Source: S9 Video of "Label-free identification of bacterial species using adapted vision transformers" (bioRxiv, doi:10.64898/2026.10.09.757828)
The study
The authors film bacteria in narrow microfluidic traps (a "mother machine"-type chip) by phase contrast, without stains, and train neural networks to name the species from the time-lapses. They also test how much the predictions depend on fine optical detail.

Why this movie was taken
It illustrates the image filtering used for that test. It shows Escherichia coli clinical isolate EL4876, recovered from spiked donor blood and kept in the device for 60 min before imaging began. The 15 vertical strips, which appear to be the same trap, run from numerical aperture (NA) 1.45, unfiltered, at far left to simulated NA 0.10 at far right. Lower NA was simulated afterwards by Fourier filtering, not filmed with other objectives. Grey levels are phase contrast; there are no fluorescent markers. Growth medium flows through the chip. One frame per minute, clock 0 to 54 min at top right. No scale bar; the traps were cropped to about 1.45 µm wide for analysis.

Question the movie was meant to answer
What can be seen of the bacteria in the trap over time, and how does this compare across the simulated apertures?

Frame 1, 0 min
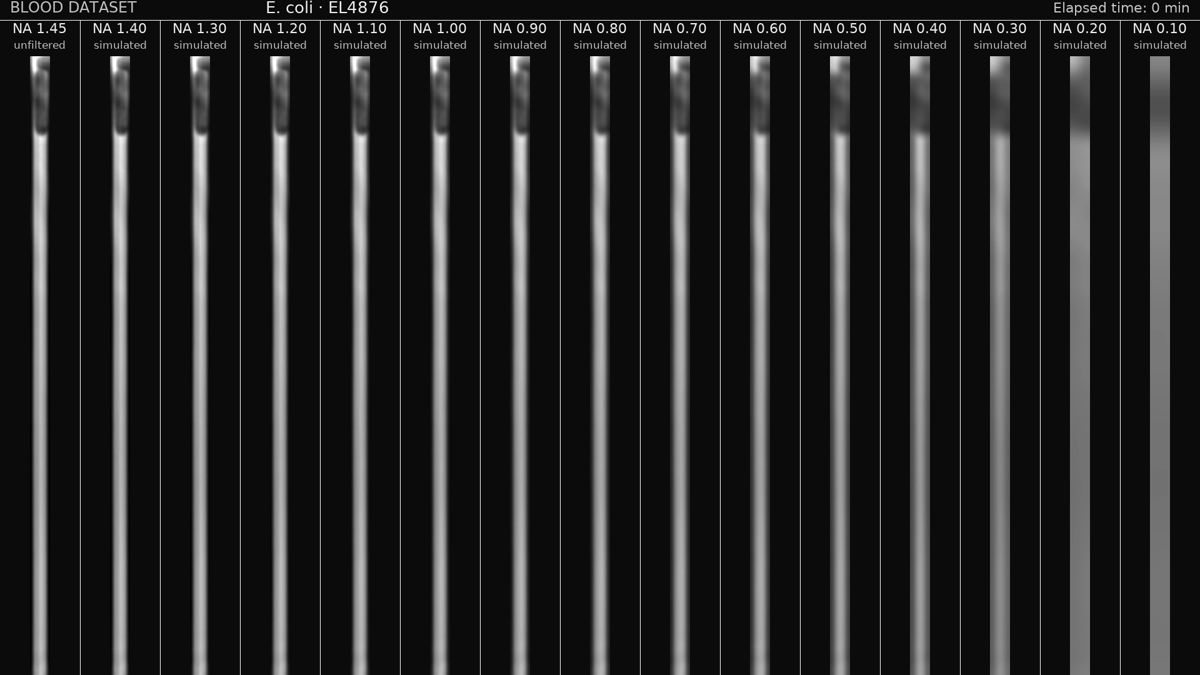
The system is one microfluidic trap, a channel about as wide as a bacterium, holding *Escherichia coli* isolate EL4876 from spiked donor blood. In phase contrast, cytoplasm packed with protein, RNA and DNA delays light more than medium does, so the cell body looks dark without a stain. *E. coli* is known to grow by inserting new peptidoglycan along its side wall, keeping its width nearly constant, and to divide when FtsZ organises a septum at midcell. In such a trap, flowing medium supplies nutrients and growth can only push cells along the channel. The movie can therefore follow elongation and division, and test which of these features survive as simulated aperture falls.

At 0 min, after an hour in the device, bacterial material occupies only one end of the trap and the rest is open medium. The inner pole rests against a knob on one side wall, probably the physical stop that in the same group's chips holds cells back but lets fluid pass [PMC12416834]. Taking the strip as about 1.45 µm wide, the cell body is roughly 4.5 µm long, with a rounded pole facing the empty channel. Its mottled interior could be uneven cytoplasm and nucleoid, or two closely packed cells; no septum is clear. Growth cannot be judged from one frame. The outline and mottling fade through the lower apertures, and at NA 0.10 only a diffuse dark mass remains.

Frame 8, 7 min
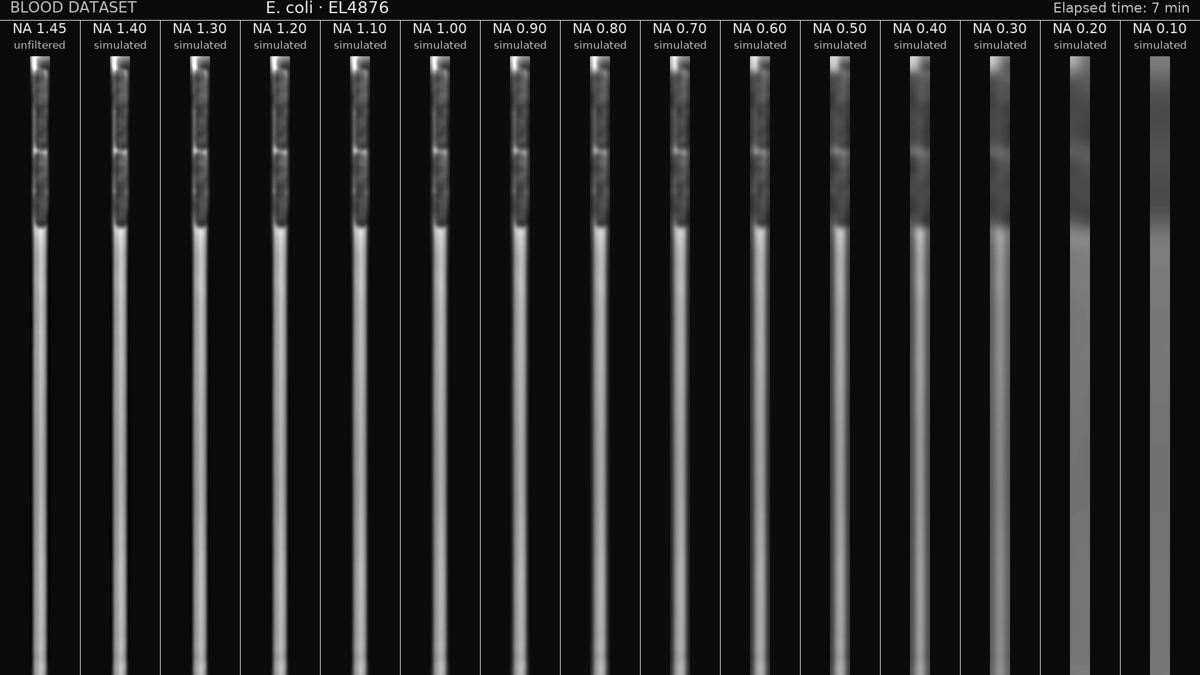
A second *E. coli* has joined the first, and both are elongating. Between 3 and 4 min the bacterial column roughly doubles in length, far too fast for growth, while the first cell keeps its full length. Division of the first cell therefore cannot explain it. At 3 min the rest of the channel is empty, so within one minute the newcomer, about 4.6 µm long, travelled nearly 40 µm and stopped pole to pole against the resident cell. It was probably carried in by medium moving toward the stop, which lets fluid past in this kind of chip [PMC12416834], although swimming cannot be excluded. The bright line between them is this contact gap, not a septum.

The inner cell lengthens steadily from about 4.5 to 5.8 µm over 7 min at little-changed width, and its neighbour grows after arrival. This fits side-wall insertion and, if exponential, a doubling time of very roughly 20 min. No septum is clear yet in either cell.

The gap remains recognisable to about NA 0.30, is only faint at 0.20, and is lost at 0.10, where the two cells merge but the longer mass still shows.

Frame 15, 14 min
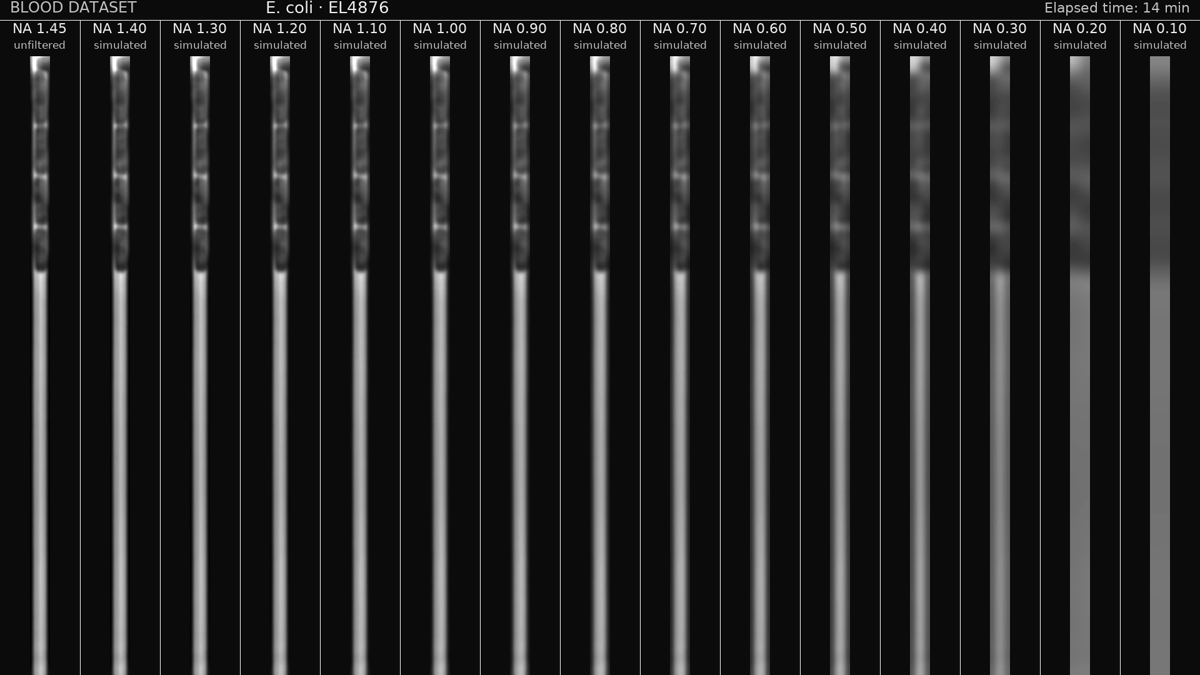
Both *E. coli* cells are now dividing near midcell while they keep growing, making four compartments from two. The outer cell goes first: a faint bright line crosses it at about 8–9 min and sharpens over the next few minutes. The inner cell follows from about 10 min, and its line is still the weaker one. Each line strengthens gradually without any jump in column length, so this is septation, not another cell arriving. FtsZ-guided wall synthesis is probably drawing the envelope inward and thinning the cytoplasm there, although phase contrast cannot show whether the daughters have fully separated.

The column lengthens from about 12 to 15 µm, a doubling time near 20 min, so septation does not visibly pause elongation. Because the inner end is blocked, growth pushes the outer pole toward the open channel. The daughters are roughly 3.4–4.2 µm long.

The inner septum is barely detectable at NA 0.30, while the outer one persists faintly to 0.20. At 0.10 only column lengthening survives.

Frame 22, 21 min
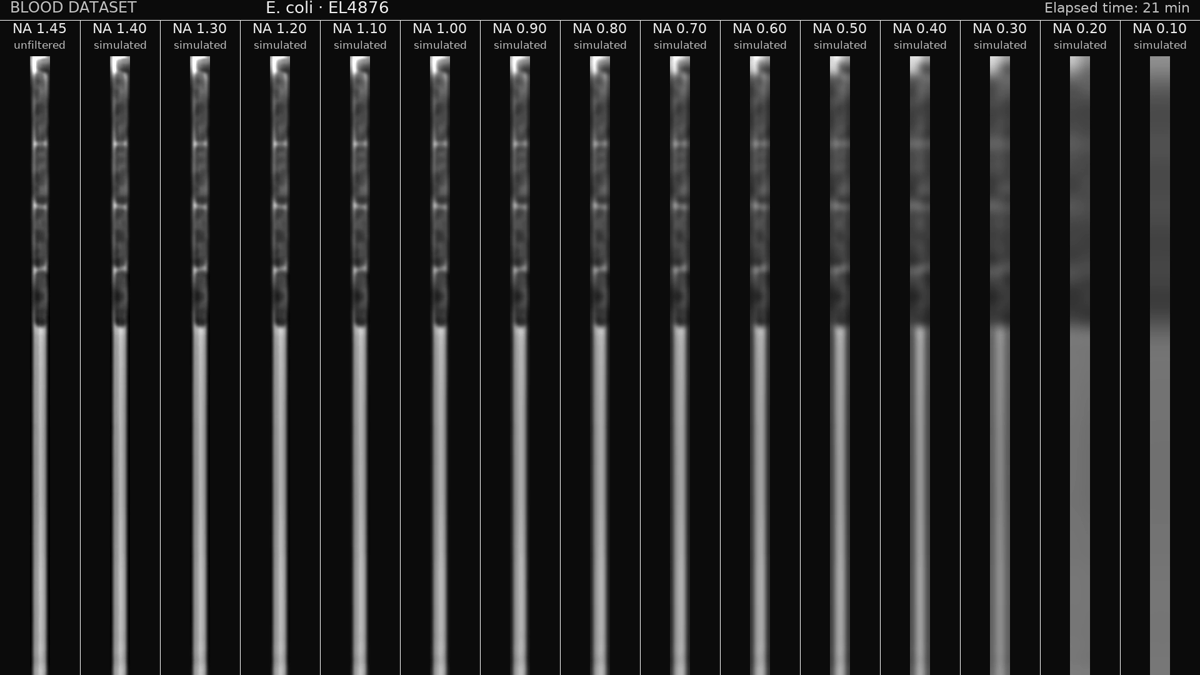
All four *E. coli* daughters are now in the elongation part of their cycle, with no further division visible. They have lengthened from roughly 3.4–4.2 µm to 4.2–5.4 µm, taking the column from about 15 to 19 µm. Its doubling time is still near 20 min, so wall synthesis keeps pace after division.

Each boundary moves farther than the one behind it, from about 1.3 µm at the innermost to 4 µm at the outer pole. The movement is smooth, so every cell is adding length against the blocked end, with no sign of another arrival by flow. The inner septum has sharpened to resemble the older boundaries, which suggests that constriction there is finished or nearly so. The mottling shifts, but phase contrast cannot show whether this is nucleoid segregation. New septa are probably several minutes away, as the cells are still shorter than their parents were at septation.

The boundaries are faint at NA 0.30 and nearly lost at 0.20; column growth remains measurable even at 0.10.

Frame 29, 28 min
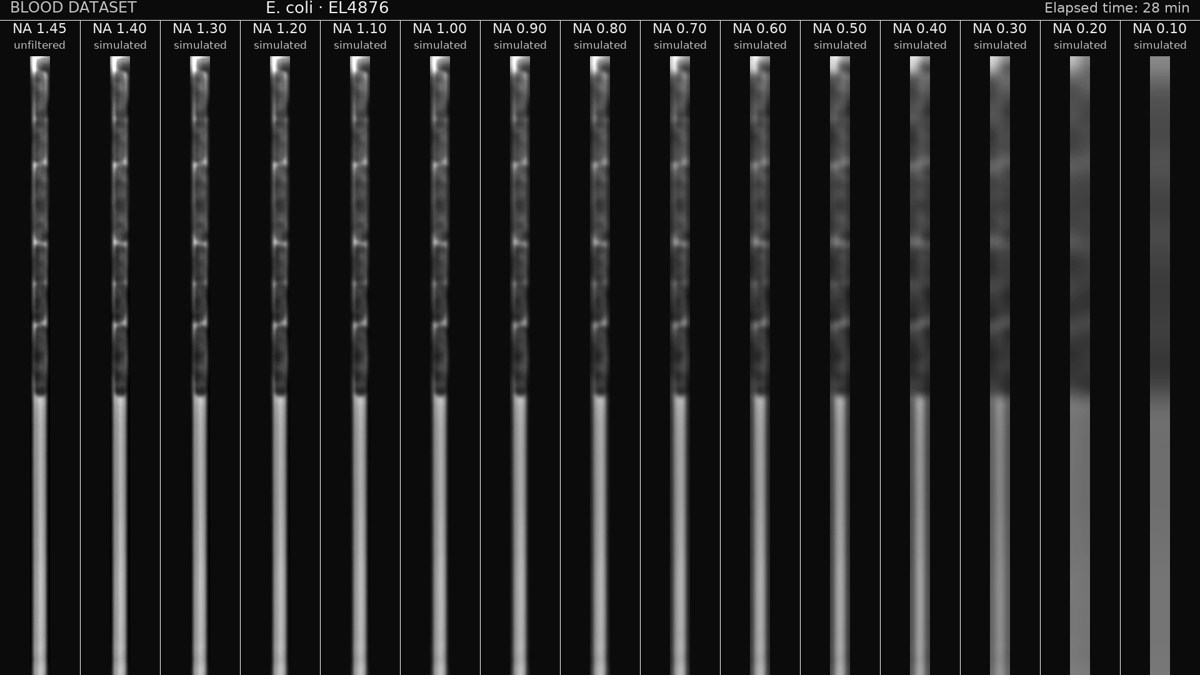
A second round of division is starting in two of the four *E. coli* cells. From about 26–27 min, faint lines appear near the middle of the innermost cell and of the third cell, splitting them into halves of about 3.3 and 3.0 µm. They are much weaker than the older boundaries, so they are probably early septa with constriction still incomplete.

These cells are the longer member of each sister pair, at about 6.7 and 6.0 µm; their sisters, at 5.8 and 5.3 µm, show no clear septum. Unequal size at birth may explain the stagger. Septa return roughly 17 min after the first round, close to the mass doubling time, as balanced growth requires. The column lengthens from about 19 to 24 µm, still doubling in about 20 min.

The older boundaries brighten and some tilt, probably as new poles round and separate. They persist faintly at NA 0.20, whereas the new septa are hard to detect below about 0.50.

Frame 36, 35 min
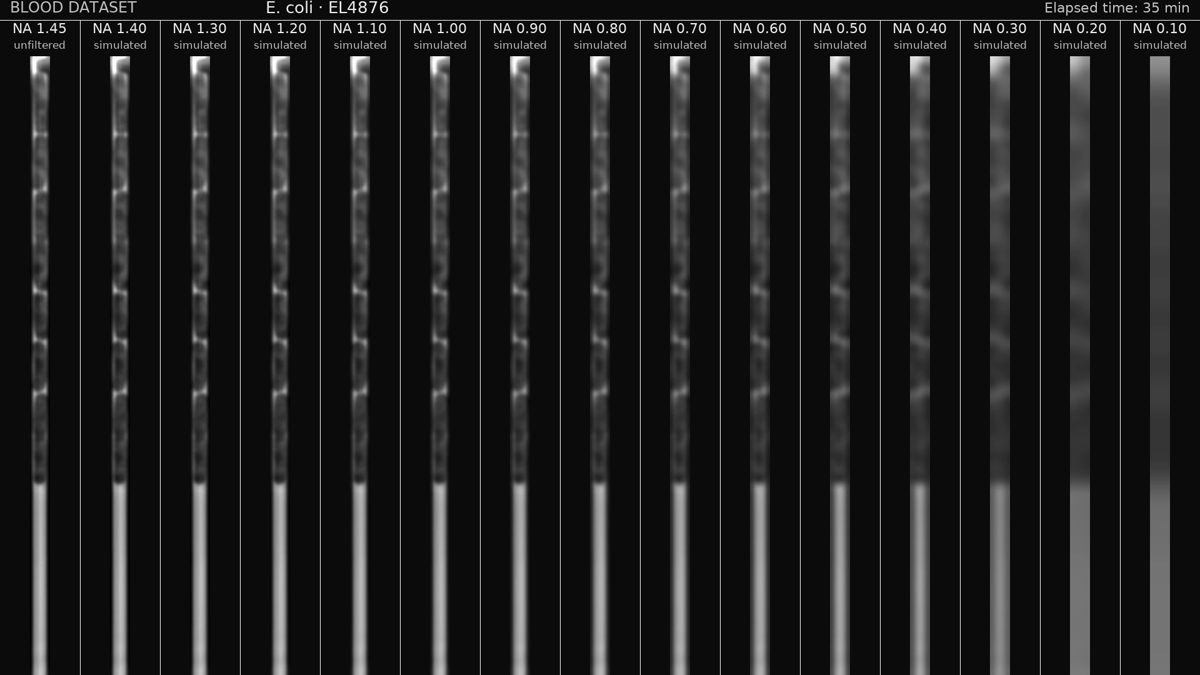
The remaining two *E. coli* cells now appear to be starting their second division, about 7 min after their sisters. At about 34–35 min, very faint lines appear near midcell in the second cell and the outermost one, at about 7.4 and 6.7 µm, so these are probably early septa. If they complete, four cells become eight.

The septa first seen at 26–27 min have strengthened, and the third cell's now tilts like the older boundaries. This suggests new poles forming, though full separation is not resolved. Their daughters have grown to about 3.7–4.5 µm.

The late cells are longer than their sisters were at septation, which weakens my suggestion that birth size alone explains the stagger. Variable timing of chromosome replication or FtsZ assembly may contribute.

The column lengthens smoothly from about 24 to 30 µm, still doubling in about 20 min, so crowding has not slowed growth.

The third cell's septum now persists to about NA 0.30 and faintly to 0.20, whereas the newest lines need higher apertures.

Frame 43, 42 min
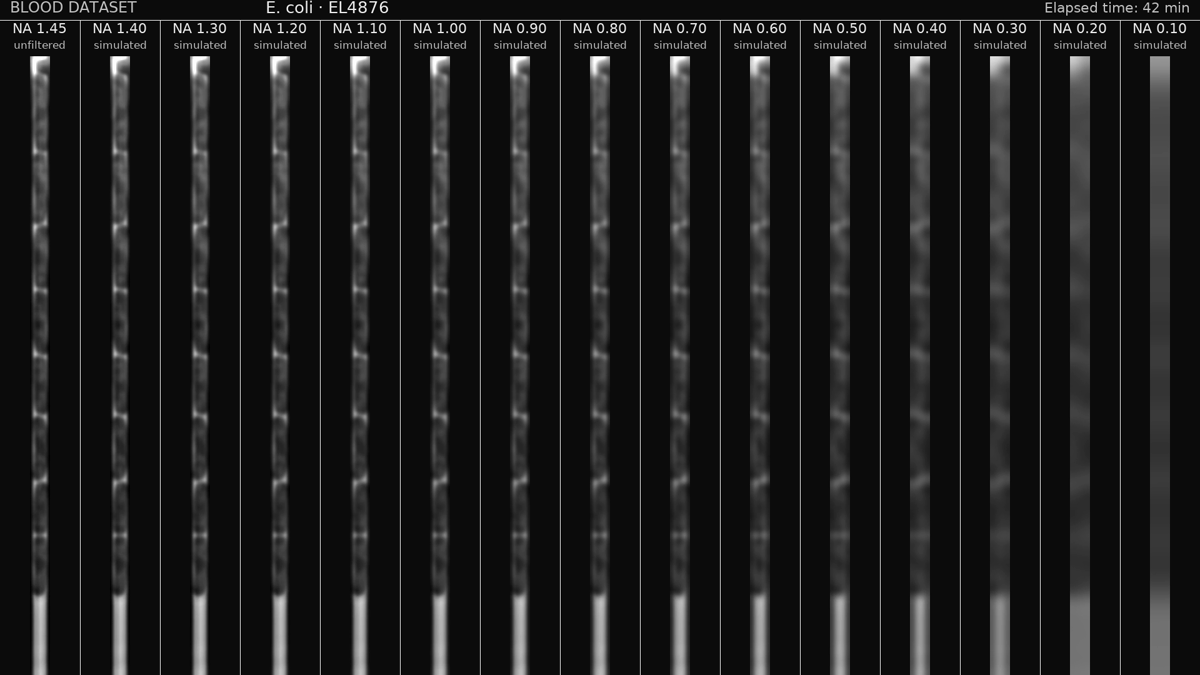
The last two *E. coli* septa have developed, confirming the second round of division: four cells have become eight compartments. The second cell's septum advances faster, and by about 40–42 min it is nearly as sharp and tilted as the older boundaries, probably because its new poles are rounding. The outermost cell's septum stays straighter and weaker even at 42 min, so constriction there may still be incomplete.

All eight daughters keep elongating, from roughly 3.3–4.5 to 3.9–5.8 µm. None shows a third-round septum, which fits lengths still below those at the previous septation.

The column grows from about 30 to 38 µm, doubling in about 20 min. Cells against the stop lengthen about as fast as those near open medium, so nutrients are probably not limiting even eight cells deep. That is expected here: the stop probably lets medium leak past, and even in dead-end channels about 50 µm long the calculated glucose drop at the inner end is only about 10% [PMC5938360]. Growth adds up along the line, pushing the outer pole about 8 µm but the innermost boundary only about 1.4 µm.

The second cell's septum is now recognisable at NA 0.30, while the outermost one is only faint there.

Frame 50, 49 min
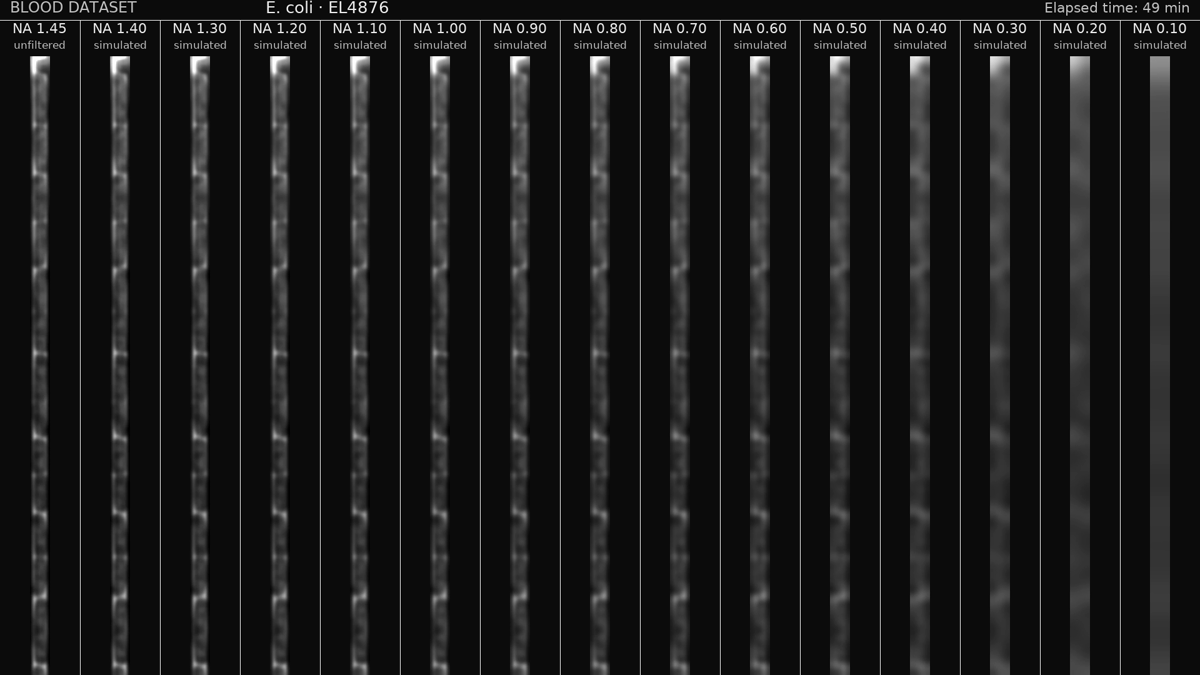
A third round of division is starting in the *E. coli* column, and the order follows birth order. Faint lines appear near midcell in four of the eight cells: from about 46–47 min in the fifth and sixth, and from about 47–48 min in the two innermost. All four are daughters of the pairs whose septa came first, about 20 min ago. Their cousins, born some 8 min later, show no clear septum. The simplest reading is that each cell takes about one doubling time from one septum to the next, so those born first are ready first; no inherited timer is needed.

Length alone does not set the order: the fifth cell is septating at about 5.6 µm, while the third and fourth, near 6 µm, are not. In *E. coli*, division often follows a roughly constant added size rather than a fixed length [PMC6890467], which fits this. The outermost septum has sharpened and tilted, suggesting its constriction has advanced.

The outer pole leaves the view just after 46 min, but the last boundary moves about 9.5 µm outward, still consistent with a 20-min doubling. With that pole gone, NA 0.10 no longer shows growth; the new septa are hard to detect below about 0.50.

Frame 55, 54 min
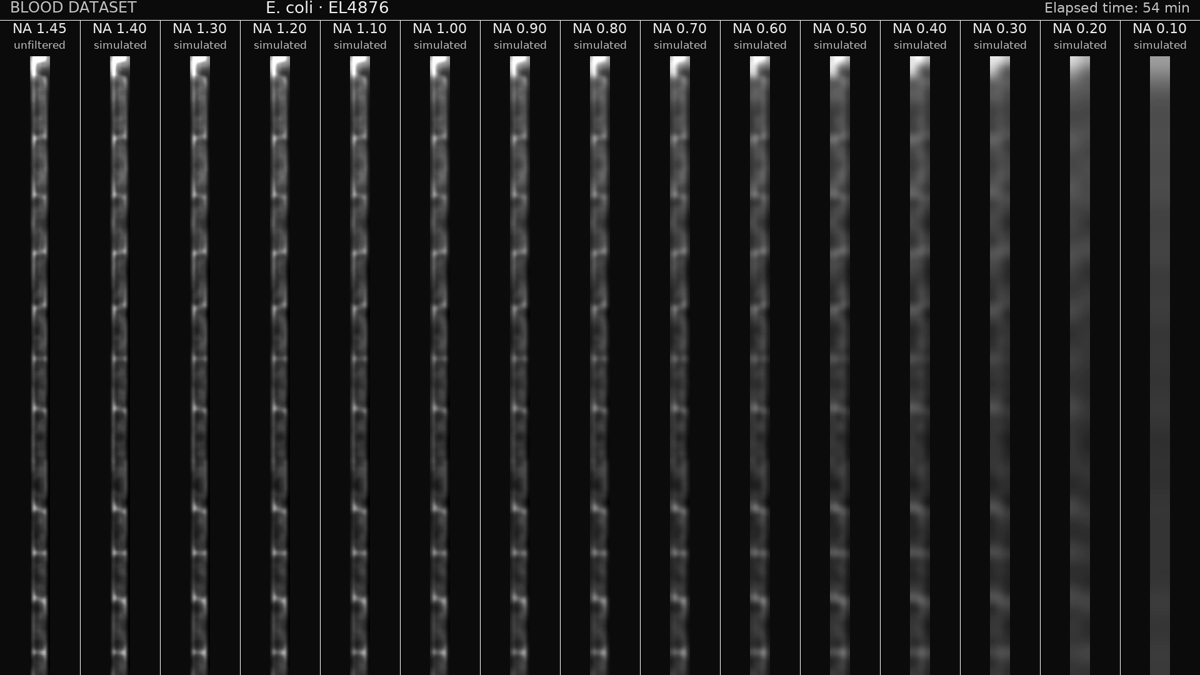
Third-round division has reached the *E. coli* lineage that lagged. From about 51 min the third cell forms a septum at midcell, giving two halves of about 3.6 µm by 54 min. Its sister, the fourth cell, is just as long at about 7.3 µm yet shows no clear septum. These two were born from the same septum at 34–35 min, so neither age nor length explains the difference. Sisters evidently drift apart within one cycle, perhaps through chance differences in chromosome replication or FtsZ assembly.

The four septa seen by 49 min have all strengthened until each is at least as strong as the older boundaries beside it, suggesting advanced constriction. The innermost pair have also begun to tilt, probably as new poles round, while those in the fifth and sixth cells remain straight.

The traceable column lengthens about 19% in 5 min, still a doubling time near 20 min, so growth has stayed steady throughout. It pushes the sixth cell's outer boundary out of view, hiding any divisions beyond it.

The innermost septa persist faintly to NA 0.30; the third cell's fades around 0.40. At 0.10, neither divisions nor growth can be read.

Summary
*E. coli* grows here as a single file against a stop at one end of a narrow trap. Wall insertion lengthens each cell, septation divides it near midcell, and the added length pushes every cell toward open medium. Dense cytoplasm gives the phase contrast, so no stain is needed.

One cell about 4.5 µm long was present at 0 min. A second joined between 3 and 4 min, too suddenly for growth and probably carried by flow. Septa crossed the outer cell from 8–9 min and the inner cell from about 10 min, making four compartments. A second round began at 26–27 min in two cells and at 34–35 min in the other two, giving eight by 42 min. A third round started around 46–48 min and reached the lagging lineage from about 51 min; five third-round septa are visible at 54 min.

The column doubled in about 20 min throughout, with no visible pause during septation or crowding. The outer pole left the view just after 46 min.

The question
The movie answers this clearly for visibility in one trap. At high NA it shows cell outlines, mottled interiors, elongation and successive septa (14, 28, 42 and 54 min). Mature boundaries keep roughly a third of their unfiltered contrast at NA 0.30 and a sixth at 0.20, so they persist faintly to about 0.30, some to 0.20, whereas new septa are hard to detect below about 0.50 (28 min). At 0.10, only the mass and its advancing edge remain, so growth is readable until that edge leaves around 46 min; by 54 min neither growth nor division is. Growth therefore survives filtering better than division.

The movie cannot show which details identify the species, and simulated filtering may not reproduce a real low-NA objective.

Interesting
1. Third-round division follows birth order, but sisters can still diverge. The four cells born about 8 min earlier septated first, roughly 20 min after their own birth septa, which needs no inherited timer. The third and fourth cells, born from one septum and equally long, had nevertheless diverged by 54 min. Chance in replication or FtsZ assembly could explain this. The order is clear, the cause uncertain, and the sample tiny. Many lineages with labelled replisomes and FtsZ would test it.

2. The resident founder's descendants are longer than the later arrival's: at 42 min about 4.6–5.8 versus 3.9–4.8 µm, and second-round septa appeared at 6.7–7.4 versus 6.0–6.7 µm. Founders might differ in size or physiological state, or position might matter. I am moderately sure of the difference in this trap, not of its cause. Tracking more traps, with arrival order and position separated, would help.

3. From 42 to 54 min, each of the five innermost cells and its progeny lengthens about 1.5-fold, regardless of depth. Nutrients are probably not limiting there, as expected if medium leaks past the stop, which it does in the same group's chips [PMC12416834]. I am fairly confident for this column. Diluted medium should reveal when a gradient appears; much longer traps would be a poorer test, because in dead-end channels of 100 µm or more friction, rather than nutrient supply, limited growth [PMC5938360].

